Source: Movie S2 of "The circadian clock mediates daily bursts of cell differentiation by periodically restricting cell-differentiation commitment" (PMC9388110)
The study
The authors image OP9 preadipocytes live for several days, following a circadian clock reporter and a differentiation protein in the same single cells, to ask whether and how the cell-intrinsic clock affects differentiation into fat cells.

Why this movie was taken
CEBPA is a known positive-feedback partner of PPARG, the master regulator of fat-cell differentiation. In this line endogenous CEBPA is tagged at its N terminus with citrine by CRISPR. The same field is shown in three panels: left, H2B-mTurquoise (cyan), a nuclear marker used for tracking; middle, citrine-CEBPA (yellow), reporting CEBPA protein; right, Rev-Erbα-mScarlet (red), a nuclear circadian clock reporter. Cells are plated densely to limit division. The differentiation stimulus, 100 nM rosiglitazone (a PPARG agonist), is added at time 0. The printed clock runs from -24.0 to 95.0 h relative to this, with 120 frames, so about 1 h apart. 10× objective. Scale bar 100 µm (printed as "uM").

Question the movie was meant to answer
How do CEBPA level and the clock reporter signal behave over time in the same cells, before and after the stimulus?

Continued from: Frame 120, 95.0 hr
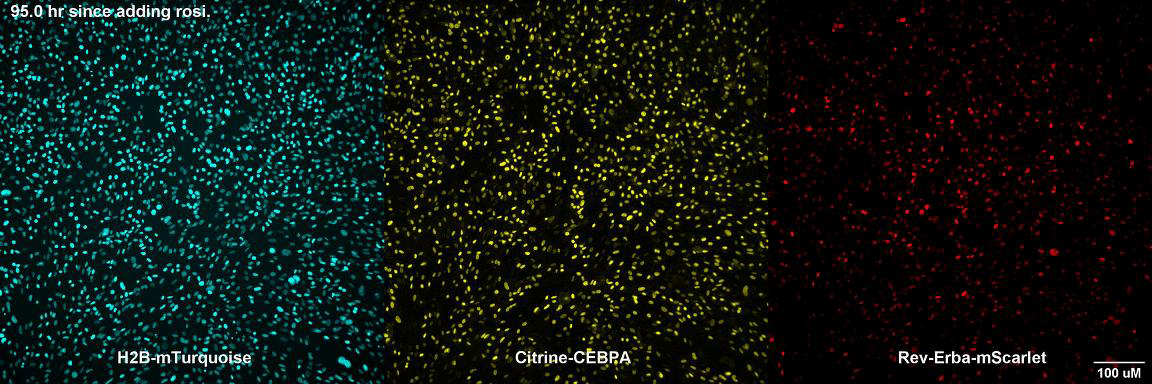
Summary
OP9 preadipocytes run two circuits that may be linked: a clock in which BMAL1:CLOCK drives Rev-Erbα and is then repressed, and a PPARG-CEBPA loop that rosiglitazone activates through PPARG. Before the drug, the Rev-Erbα reporter was already falling, reached a trough near -14 h and peaked near -2 h, so the clocks were partly aligned. Rhythms continued on the drug, with troughs near 10, 35, 59 and 85 h and peaks near 22, 47 and 72 h, a period of 24-25 h. A fifth rise was under way at 95 h. The layer's rhythm flattened with time, mainly because cells drifted out of phase.

Citrine-CEBPA was faint at -24 h, fell to a floor by -16 h and stayed low until the drug. It began to rise at 2-4 h, was clear by 11 h and climbed without a pause until about 60 h, then slowed and levelled off by about 78 h. Cells joined at different times: clearly labelled nuclei were about 2% at 3 h, 30% at 24 h, 60% at 48 h and 75% from 78 h. The cells kept CEBPA while Rev-Erbα repeatedly cleared, as expected if the loop sustains synthesis. H2B-marked nuclei persisted, arguing against widespread cell loss.

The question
The movie clearly shows that Rev-Erbα cycles about daily before and after stimulation (-14, -2, 10, 22, 35 and 47 h), while CEBPA accumulates only after the drug and does not fall back with each cycle (compare 0, 45 and 71 h). Across the layer, CEBPA rose while Rev-Erbα was falling (3-10 h), climbing (13-21 h and 38-45 h) and falling again (24-31 h and 50-56 h), so the average shows no daily steps. In nuclei that could be followed for a day or more, the onset of high CEBPA showed no significant preference for a phase of the cell's own Rev-Erbα rhythm. That test is weak: tracks are short, nuclei are only a few picture elements wide, and the movie is compressed. It cannot exclude clock gating of commitment within single cells, and the movie has no clock perturbation.

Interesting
1. Neighbouring nuclei started to accumulate CEBPA anywhere from a few hours to more than two days after the same drug, and about a quarter remained weak at the end. In OP9 cells, rosiglitazone is known to trigger a cooperative switch built from positive feedback, with bimodal CEBPA (PMC4959269), so starting PPARG or CEBPA level may decide when each cell crosses the threshold. Clock phase could also contribute. The variation is clear, its source is a guess. Cells on one side of the field lagged by several hours and later nearly caught up, so local conditions may matter too. Adding drug at different clock phases, with full single-cell tracking, would test this.

2. The shallow late troughs come mainly from lost alignment. Tracked nuclei still swing strongly at 71-95 h, but the coherence of their phases, on a scale from 0 to 1, falls from about 0.8 in the first cycles to 0.5 at 52-76 h and 0.3 at 71-95 h. Weak coupling between the clocks would do this. Differentiation might also change each cell's period. I am fairly confident of the drift, less of its cause. A vehicle control and a late resynchronizing pulse, which should restore deep troughs, would separate these.

3. CEBPA fell in the first hours of filming, together with Rev-Erbα, but did not recover with it. The companion line carrying citrine-PPARG lost its faint signal over the same hours, so settling after plating or at the start of imaging is more likely than clock control. Longer unstimulated filming would tell.

